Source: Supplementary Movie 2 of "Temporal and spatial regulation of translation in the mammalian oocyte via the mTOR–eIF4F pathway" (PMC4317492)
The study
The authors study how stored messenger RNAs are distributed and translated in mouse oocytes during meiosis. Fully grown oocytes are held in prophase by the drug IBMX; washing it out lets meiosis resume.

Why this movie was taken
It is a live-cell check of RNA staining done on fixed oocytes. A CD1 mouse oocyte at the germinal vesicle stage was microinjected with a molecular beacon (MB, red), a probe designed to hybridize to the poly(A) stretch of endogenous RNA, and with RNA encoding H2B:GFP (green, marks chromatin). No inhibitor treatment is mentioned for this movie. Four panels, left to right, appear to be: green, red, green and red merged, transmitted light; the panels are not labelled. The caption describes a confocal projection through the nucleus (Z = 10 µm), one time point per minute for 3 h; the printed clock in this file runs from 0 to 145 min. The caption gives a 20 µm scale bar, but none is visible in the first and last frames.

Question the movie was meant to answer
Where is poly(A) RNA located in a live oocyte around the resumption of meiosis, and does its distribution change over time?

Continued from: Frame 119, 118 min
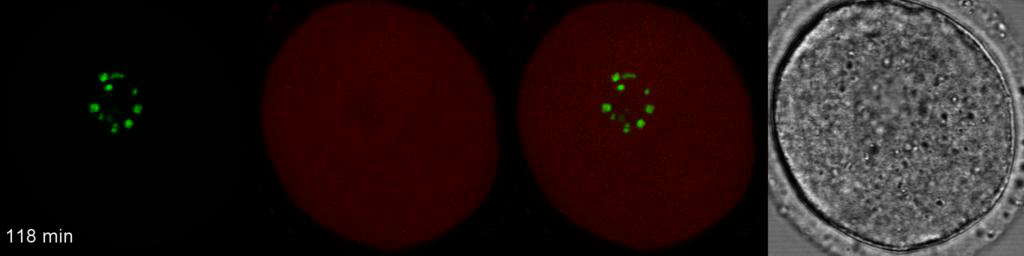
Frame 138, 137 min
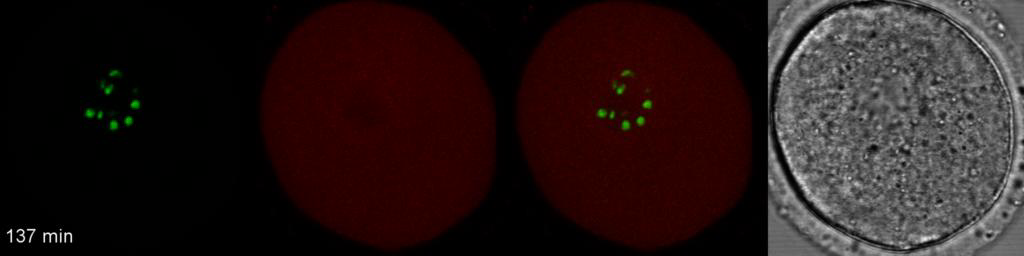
The oocyte remains in prometaphase I, about two hours after breakdown, and its bivalents are still adjusting around the central space rather than lining up on a plate. The H2B-marked ring keeps roughly the same size, but one flank chromosome moves gradually outward by about 2 µm, widening its gap from the small group at the neighbouring end, while the bodies opposite shift only slightly. Microtubule forces on individual bivalents probably cause this uneven movement. An elongated, curved body at that end brightens at 121 min, nearly disappears around 128–131 min and is visible again by 137 min, so it more likely crosses the slab than changes condensation.

The granule-poor area inside the ring persists, and the beacon-poor zone becomes a little clearer, about 10% below its surroundings at 126–132 min, lying toward the flank where that chromosome moved. Exclusion by a growing spindle is probable, though nearby chromosomes may also displace beacon. A weak beacon focus shows inside the ring at 128 min and for about 4 min at 133–136 min, nearer the centre than the one lost at 117 min; it may be the same slow body crossing the slab. The surrounding cytoplasm stays even, so poly(A) RNA still shows no visible recruitment to the presumed spindle.

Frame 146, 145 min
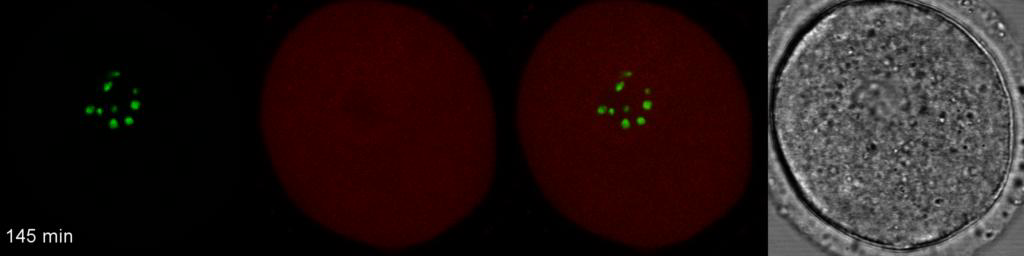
The oocyte ends the movie still in prometaphase I, about 130 min after breakdown, with its bivalents around the central space and no metaphase plate. The H2B-marked ring keeps its size, and most bodies move by no more than about a micrometre. The curved body at one end fades again, while two faint bodies, one inside the ring and one on its flank, become clearer. Bivalents are probably still crossing the slab as microtubules shift them. In other mouse oocytes alignment takes several hours, so this is not evidence of arrest.

The beacon-poor zone persists and changes little, ending about 7% below its surroundings. A tiny beacon focus shows within the ring at 138–141 min and is gone by 142 min.

Overall, the beacon changes from nuclear enrichment, with foci, to an almost even cytoplasmic signal after breakdown, about 15% brighter than before, without visible accumulation at the chromosomes. The movie cannot separate bound poly(A) RNA from free probe, or show translation.

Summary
A prophase-arrested oocyte keeps its chromatin and nuclear RNA inside the germinal vesicle until CDK1 activation dismantles the nucleus. At 0 min the beacon fills the nucleus, with foci mostly around the nucleolus, and the cytoplasm is weak. From 1 to 9 min the nucleus is dented, probably by cytoskeletal forces, but stays closed. The nucleolus shrinks at 7–9 min and is almost gone by 10 min; its chromatin ring collapses, the nucleus shrinks, and a large beacon focus forms at the nucleolar site by 11 min. Diffuse nuclear beacon then drops about tenfold from 11 to 16 min, while the cytoplasm brightens by about 15% between 0 and 17 min, so the envelope has failed. Foci among the chromatin outlast it and mostly fade by 34 min; one or two compact ones persist much longer. H2B-marked clumps become rods by 34 min, probably condensing bivalents, which form an open ring about 18 by 14 µm by 46 min and about 22 µm long by 99 min. A growing spindle, unlabelled here, probably occupies its centre. At 145 min, about 130 min after breakdown, there is no metaphase plate, so the oocyte is still in prometaphase I.

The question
The movie answers this partly. Beacon distribution clearly changes: it is concentrated in the nucleus, with foci, at 0–11 min; only foci stand out at 16 min; and the cytoplasm is almost even by 63–145 min, with a zone 7–10% poorer in beacon inside the chromosome ring and no lasting accumulation at chromosomes. The cytoplasmic rise is about what emptying the nucleus into the whole oocyte should give, if the display is linear, so the nuclear pool seems to mix rather than vanish. If the beacon reports poly(A) RNA, that pool disperses at breakdown. However, free probe also enters nuclei and would escape the same way, and no control beacon is shown. Weak cytoplasmic signal does not mean little RNA there, because brightness may reflect probe access. One oocyte and a 10 µm slab limit generality, and translation is not measured.

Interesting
The nucleolus disappears and a beacon focus about 4 µm across takes its place, 3–5 min before the soluble pool is lost. Smaller foci probably fuse as the chromatin collapses; this focus outlasts the envelope, then shrinks steadily to about 2 µm by 24 min. The order is fairly certain, identity is not. Speckle-like RNA assemblies dissolved by mitotic kinases are one possibility. Test with speckle and nucleolar markers, a scrambled beacon, and CDK1 or DYRK3 inhibition timed after breakdown.

One small focus stays at the large focus's site from about 33 to 85 min, joined by a second from 41 min; a single focus shows again at 98–116 min and briefly, weakly, to 141 min. They could be lasting RNA assemblies, aggregated probe or material at microtubule-organizing centres. Confidence in any of these is low. Test with pericentrin and tubulin labels, full-depth imaging and FISH.

The ring's interior becomes slightly beacon-poor from about 54 min and stays so, and it also looks granule-poor. A growing spindle may exclude cytoplasmic material; I am moderately confident. Test by labelling tubulin, adding an inert dextran and applying nocodazole. If dextran is excluded equally, the effect is physical rather than specific to RNA.

